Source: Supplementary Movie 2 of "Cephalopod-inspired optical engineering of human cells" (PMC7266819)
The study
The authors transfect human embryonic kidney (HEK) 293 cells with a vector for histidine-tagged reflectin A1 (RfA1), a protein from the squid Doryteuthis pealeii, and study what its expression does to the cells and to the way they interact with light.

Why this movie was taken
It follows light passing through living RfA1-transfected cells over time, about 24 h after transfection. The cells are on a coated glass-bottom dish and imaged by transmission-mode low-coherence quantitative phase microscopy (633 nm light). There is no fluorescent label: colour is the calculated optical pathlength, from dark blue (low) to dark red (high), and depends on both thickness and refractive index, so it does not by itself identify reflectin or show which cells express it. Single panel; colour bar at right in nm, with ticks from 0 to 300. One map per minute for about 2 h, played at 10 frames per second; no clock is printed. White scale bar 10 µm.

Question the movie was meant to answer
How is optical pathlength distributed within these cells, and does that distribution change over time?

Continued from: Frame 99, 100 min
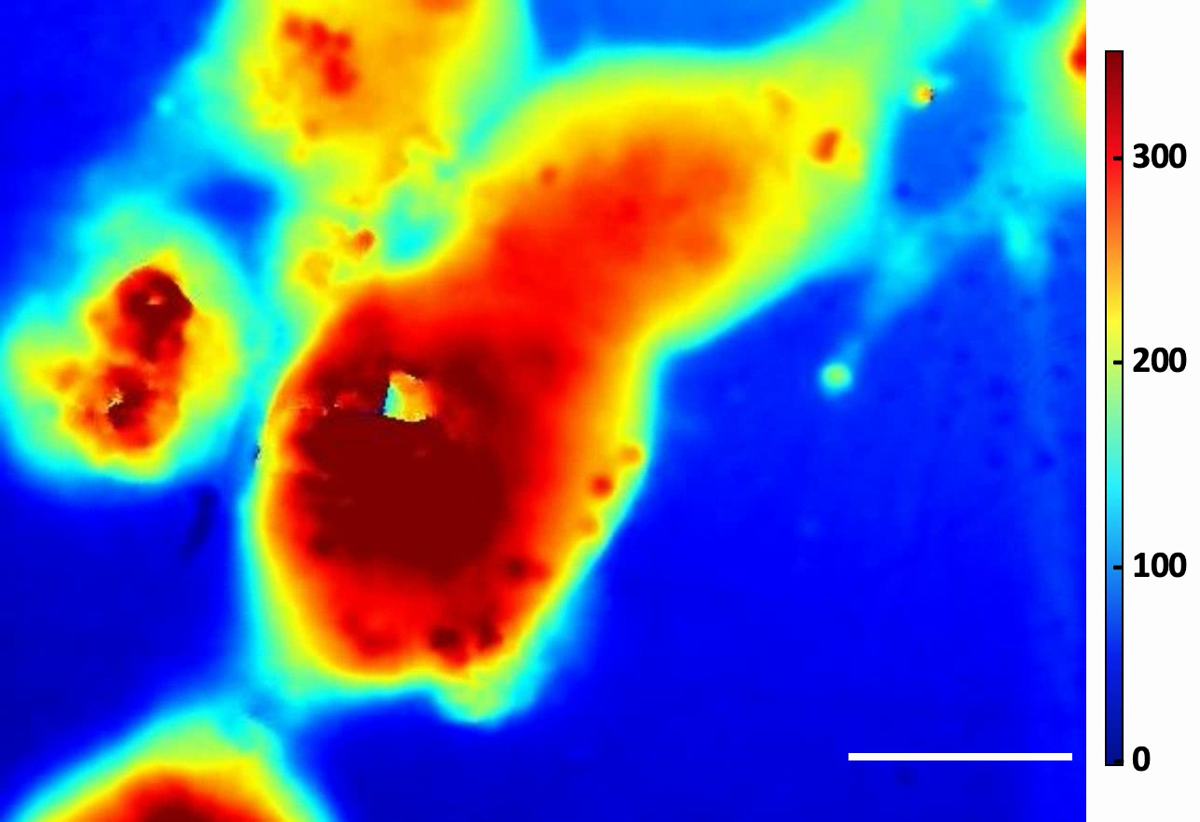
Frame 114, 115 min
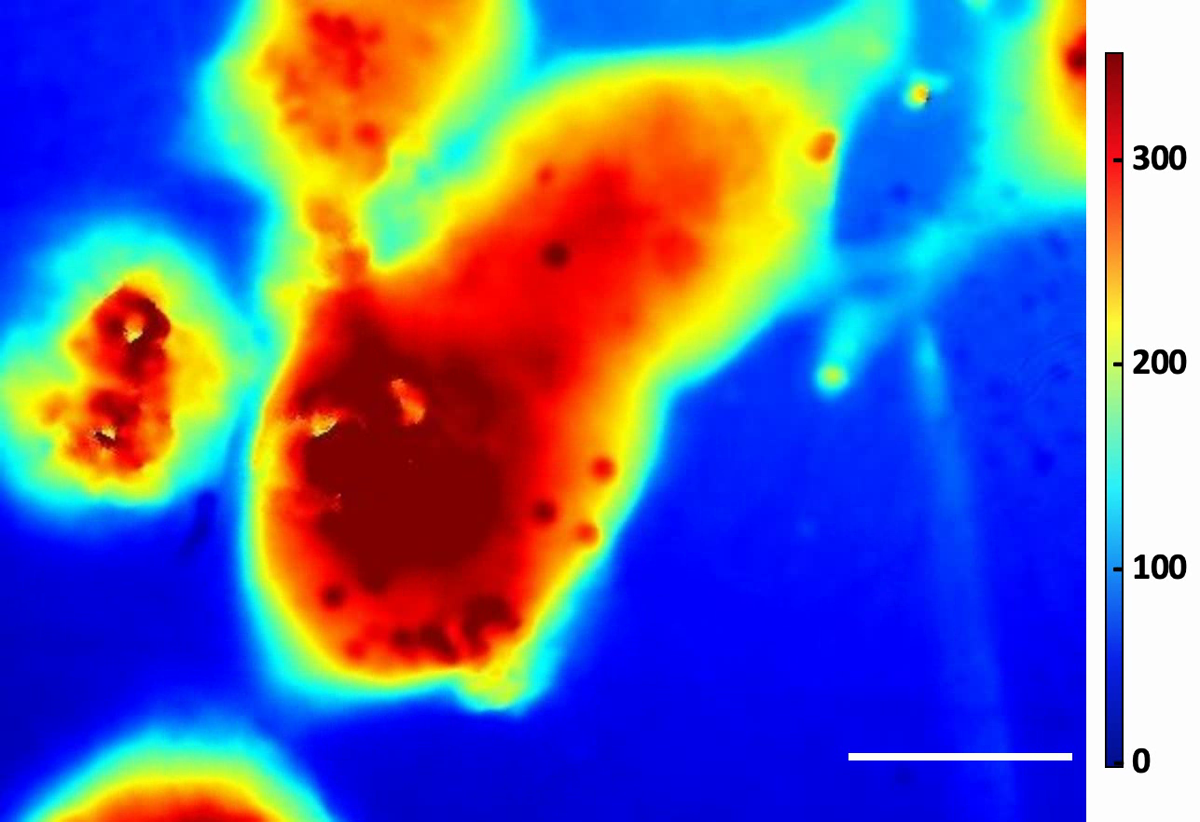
The main cell's drift toward the rounded cell nearly stops, and it starts giving up its hold at the far end. The core and side margins barely advance, while the thin sheet beyond the extension draws back about 2 µm after 112 min. Its new concave edge meets the outer spot, which has hardly moved, as if membrane under tension is retracting between remaining adhesions.

Beneath this, cargo keeps moving in both directions. A dense body about 1 µm wide leaves the upper border at 110 min and is some 8.5 µm away, across the base of the extension, by 113 min, covering about 6 µm of that in one minute. It then doubles back about 3 µm by 115 min. A fast run followed by a reversal favours a cargo carried by opposing motors over diffusion or bulk flow. The lower-tip bodies crowd into one band at 112 min, then separate again. The core's upper lobe returns above the scale, so its earlier decline was reversible.

The upper neighbour loses its left lamella and gains pathlength as it compacts, but dense strands still join it to the main cell. The contact with the lower neighbour stays thin, only slightly above background. A long, straight process sharpens and sweeps toward the main cell, probably a retraction fibre under tension.

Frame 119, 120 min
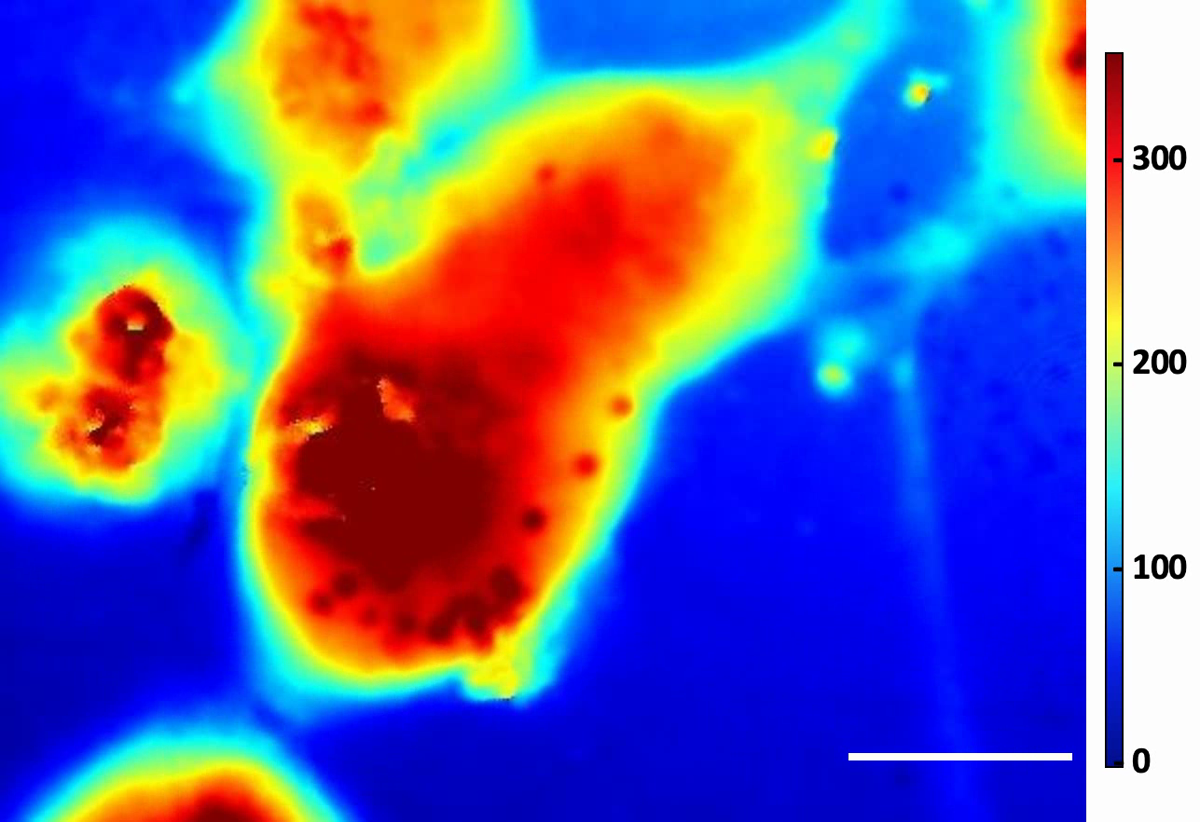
The main cell ends the movie still circulating small bodies around a stable dense core. The body that entered the extension turns within a minute, heads for the right margin, stalls at 118–119 min, then jumps nearly 3 µm down the edge, covering about 9 µm in all. Two margin bodies nearby barely move while a third slides into the lower-tip group, which favours individual motor-driven transport over bulk flow. The travelling body's pathlength falls from near saturation to about 280 nm, mostly because it enters thinner cytoplasm, so its value need not mean lost material.

The tip bodies crowd at 119 min and form an arc by 120 min, again without lasting fusion. The core's upper lobe drops below saturation again.

The far sheet retreats slightly past the fixed outer spot, whose pathlength falls to about 220 nm, probably as the membrane there thins. The long process sweeps another 1–2 µm toward the cell.

Overall, the coarse pattern persists while its fine details keep rearranging; whether reflectin is responsible remains unresolved.

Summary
These HEK cells spread thin margins over the dish and pile their contents centrally, so optical pathlength maps both thickness and local density. At 0 min the main cell has margins of about 100–200 nm and dense lobes above the scale, near 350 nm, with the nucleus probably lying mainly beside the densest core. By 31 min it has compacted: its ragged left margin becomes a rounded body, joined from about 41 min only across a cleft of roughly 150–180 nm, and contents thicken in the extension. From about 40 min, small dense bodies gather below the core, then shift, crowd and part. From about 25 to 100 min the core and rounded body drift about 6.5–7 µm together, fastest around 61–73 min, while the extension's outer spot stays fixed. Drift nearly stops after 100 min, and the sheet beyond the extension retracts after 112 min. One dense body runs about 9 µm to the lower tip between 67 and 73 min. Another runs about 8.5 µm between 110 and 113 min, doubles back about 3 µm, then turns toward the right margin. Actomyosin contraction, adhesion and motor transport probably drive these changes, but none is labelled. The core remains the densest region, with more bodies resolved beneath it at 120 min than at 0 min.

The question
The movie answers this partly. Pathlength is clearly uneven: thin margins at about 100–200 nm, surrounding cytoplasm around 250–300 nm, a core above the scale, and compact dense bodies. The distribution also changes. The 0 and 31 min frames show large-scale reshaping, while 73, 100 and 120 min show a persistent dense core with its outline, neighbouring cytoplasm and small bodies rearranging. The area near or above the top of the scale fluctuates and shrinks from about 90 to 70 µm², so some bodies seen late may have been uncovered, not newly made. Saturation hides changes inside the core, and phase errors interrupt it. The authors describe these cells as containing moving RfA1-based structures, and the small bodies are the natural candidates. Because pathlength combines height with refractive index, and there is no reflectin label or untransfected control here, the movie alone cannot show that reflectin causes the pattern or its changes.

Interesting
1. Dense bodies repeatedly crowd and separate without lasting fusion, and many line the lower pole by 120 min, where some are seen arriving from elsewhere in the cell. They could be membrane-bound organelles, lipid droplets or solid-like protein aggregates; in HEK-293T cells, GFP-tagged RfA1 forms condensates only in the cytoplasm (PMC9259870). I am fairly sure of the separations and arrivals, but not of the bodies' identity or whether any are new. Tagged RfA1 with lipid and lysosome dyes, photobleaching recovery and three-dimensional refractive-index imaging would help.

2. Some bodies run up to about 6 µm in a minute, pause or reverse while neighbours barely move, suggesting individual, bidirectional motor transport. Confidence is moderate, because identities can be lost between one-minute frames. Faster imaging with labelled microtubules, with and without nocodazole, would test it.

3. The rounded body starts as a thick patch in the main cell's left margin, becomes outlined by about 15 min, gains pathlength and then moves with the main cell. It could be a small separate cell or a cytoplasmic fragment, perhaps still tethered, since the cleft never falls to background. The shared movement is clear, but its origin is uncertain. Nuclear and membrane labels would distinguish these, and cutting any tether or inhibiting myosin would test mechanical coupling.

